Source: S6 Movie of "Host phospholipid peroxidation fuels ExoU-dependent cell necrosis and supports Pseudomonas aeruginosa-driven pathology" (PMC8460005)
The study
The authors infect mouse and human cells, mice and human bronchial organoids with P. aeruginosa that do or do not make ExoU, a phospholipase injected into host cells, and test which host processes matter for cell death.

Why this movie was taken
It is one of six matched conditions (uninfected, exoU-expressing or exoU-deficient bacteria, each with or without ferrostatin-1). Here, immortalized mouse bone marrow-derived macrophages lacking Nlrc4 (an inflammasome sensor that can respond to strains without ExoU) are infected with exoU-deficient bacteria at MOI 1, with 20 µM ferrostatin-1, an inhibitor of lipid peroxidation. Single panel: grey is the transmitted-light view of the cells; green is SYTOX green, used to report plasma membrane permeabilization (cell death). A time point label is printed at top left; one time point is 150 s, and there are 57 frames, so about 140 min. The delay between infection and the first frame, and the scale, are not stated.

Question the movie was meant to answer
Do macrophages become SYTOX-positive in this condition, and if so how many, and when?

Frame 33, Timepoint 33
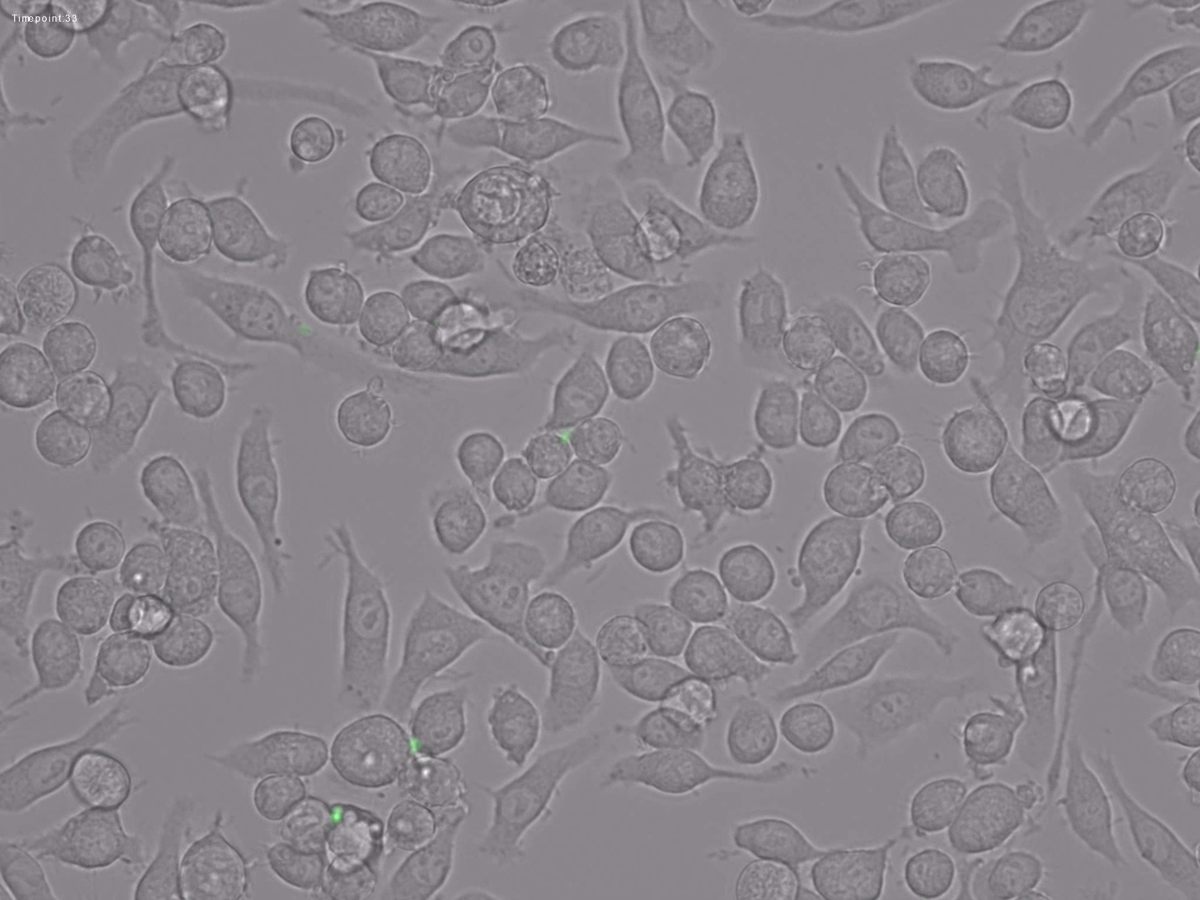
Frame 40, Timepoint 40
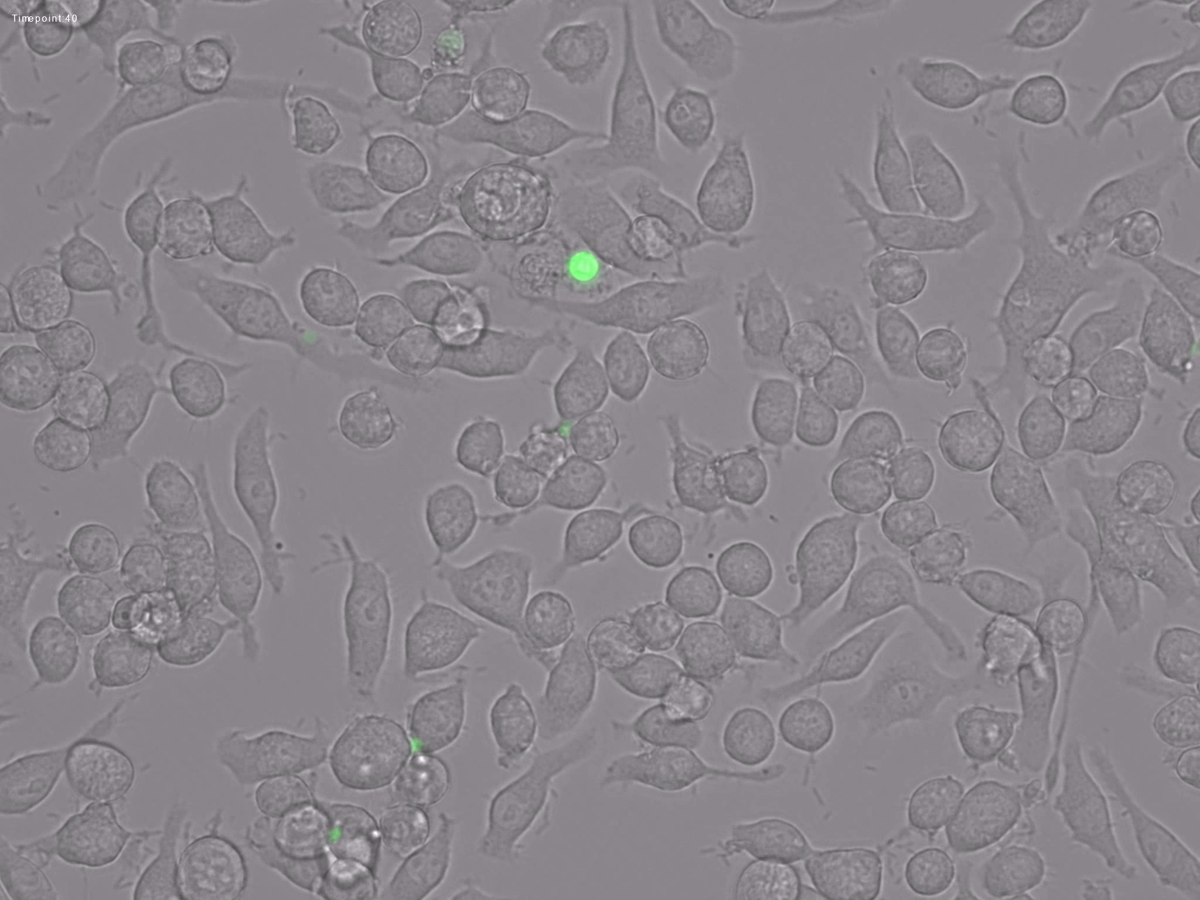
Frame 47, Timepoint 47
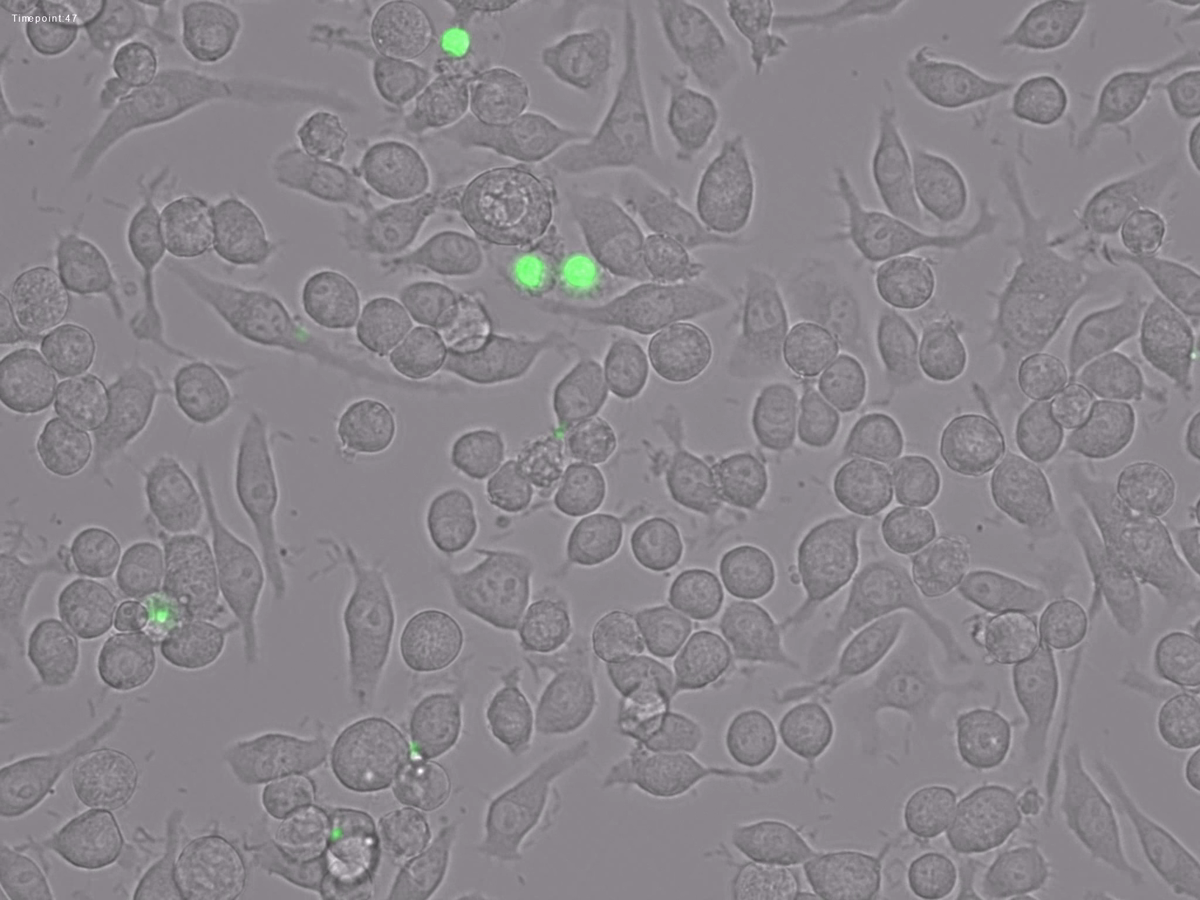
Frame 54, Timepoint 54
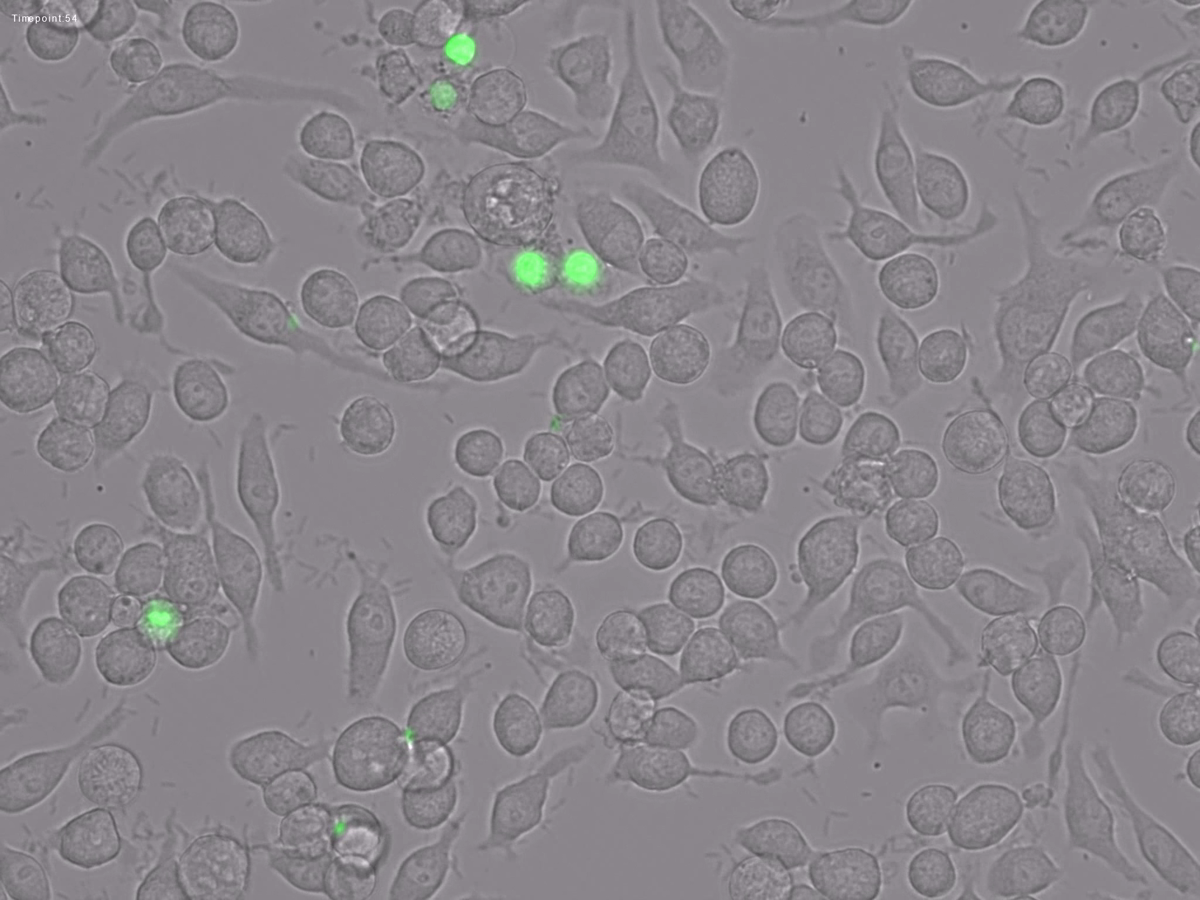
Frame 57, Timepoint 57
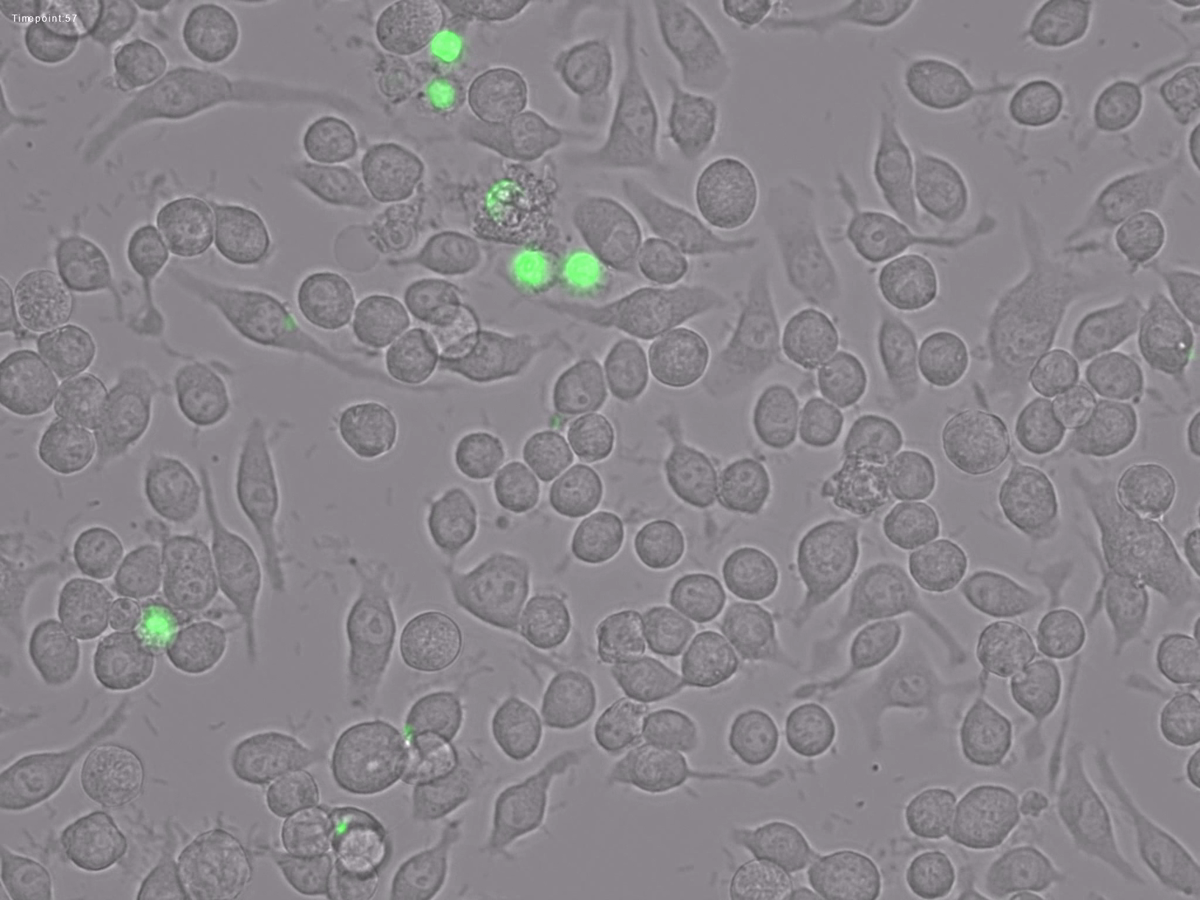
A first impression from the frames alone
Deaths begin only after about 80 min instead of being spread evenly, despite a total similar to uninfected controls. No nucleus-sized SYTOX entry occurs through frame 33. Six clear entries and a probable seventh then fall in the last 24 of 57 frames. If six independent deaths occurred at a constant rate, all would fall this late only about (24/57)^6, or 0.6%, of the time. Adjacent pairs break the independence assumption, so this is only a guide. A lag would suit bacterial growth, toxin delivery or a slow inflammasome better than constant background loss. The notes compare totals only, and a total matching the uninfected drug control could hide a different, rising hazard.

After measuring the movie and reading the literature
Late macrophage deaths also occur without infection
All six macrophages that became dye-positive in this infected field did so in the last hour of filming, but so did six of ten in two uninfected fields, a difference too small to credit the delay to the bacteria.

The observation holds. In the exoU-deficient, ferrostatin-treated field no macrophage nucleus takes up SYTOX through frame 33; then six do, first green at frames 34, 40, 41, 43, 51 and 57. Earlier green is debris of at most about 215 pixels. A seventh was not confirmed. Against a constant rate the chance is 0.6%, or about 3% if neighbouring deaths are merged or six movies are allowed for.

That the lag reflects infection is not supported. The tests that would settle it (replicate fields, known infection times, per-cell hazard, blocked inflammasome or toxin delivery) cannot be run here. The test the reader named could: all five matched movies were opened. Uninfected cells without drug show nothing new until frame 29, then entries at 29, 39 and 41. Uninfected cells with ferrostatin enter at 9, 9, 30, 45, 45, 47 and 51. The drug-free exoU-deficient field gives 24, 38, 39, 50 and 51. Entries after frame 33 are 6 of 6 in S6, 6 of 10 uninfected and 4 of 5 in S5. S6 does not differ from uninfected fields (Mann-Whitney p=0.30; Fisher p=0.23). This is a weak test: the uninfected fields do not reject a constant rate either (pooled p=0.075), and the drug-treated one has early entries. The refuting condition is met only in part.

Dye entry often trails sickness. In S1, two of three dying cells were rounded and refractile in frame 1; in S2 two of seven came from a clump blebbing from the start; in S6 three of six looked abnormal long before. What injured them is untested; handling or Opti-MEM is inference.

Several measurements point the other way. Rod-shaped bacteria rise in S6 and not in uninfected fields. One S6 cell went from normal-looking to lysed within a few frames. S6 dead nuclei tend to be larger, with overlap. An infection-driven part is therefore not excluded, at about 28%.

The paper uses these movies to illustrate ferrostatin's effect on ExoU killing and gives no onset counts. Its bulk assays show little LDH release for exoU-deficient bacteria and flat dye curves for uninfected cells and the inactive mutant. The nearest opened papers show late NLRC4-independent death with Burkholderia and dye entry as secondary necrosis. What is left as new is an onset list that does not separate infection from background.

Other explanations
(1) Infection-driven rising hazard (bacterial growth, toxin delivery or NLRC4-independent inflammasome), about 28%. For: rods rise in S6 and not in S1 or S2; S5 is 4 of 5 late; both exoU-deficient fields together are 10 of 11 late against 6 of 10 uninfected; nuclei tend larger. Against: onset times do not differ from uninfected (p=0.30); totals are no higher (S6 6, S5 5, S1 3, S2 7, not per cell); LDH release with exoU-deficient bacteria is a few percent at 2 h. The mechanism is untested.
(2) Ferrostatin delays the deaths, about 3%. Against: S5 without drug is also mostly late, and S2 with drug has entries at frame 9.
(3) Focus, display or threshold artefact hiding early deaths, about 5%. For: focus and cell roundness change in early frames. Against: debris is visible in S6 from frame 1, and the same analysis finds early positives in S2, S4 and S5.

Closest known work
Nearest opened: PMC3953413 (passages): Burkholderia in NLRC4- or caspase-1/11-deficient macrophages dies late (signs by 24 h), NLRC4-independently; same idea of delayed death, different pathogen, far later. PMC8720079 (opened, passages): SYTOX entry in secondary necrosis after apoptosis; same principle that dye entry lags dying, different cells. PMC8460005 (source, opened): same system, bulk curves flat without active ExoU, no per-cell timing. PMC8929383 (opened, key passages): ExoU and NLRC4 in mouse macrophages; no matching late kinetics seen there. Abstract only, not opened: PMC6586356 (intracellular PAO1 eventually lyses macrophages), PMC7614980 (Achromobacter, NLRC4 and NLRP3). Left as new: only the per-cell onset list, which shows no significant difference from controls.

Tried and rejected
Total green area as a death curve: S2 jumps with a floating body at the edge, so per-object onset was used. Nuclear size as a marker of lytic v apoptotic death: overlapping, few cells, one S5 object not measured, no test run. Rod counts: relative rise only. The reader's 0.6% is arithmetically right, but rejecting a constant rate in one field does not show that infection caused the lag.

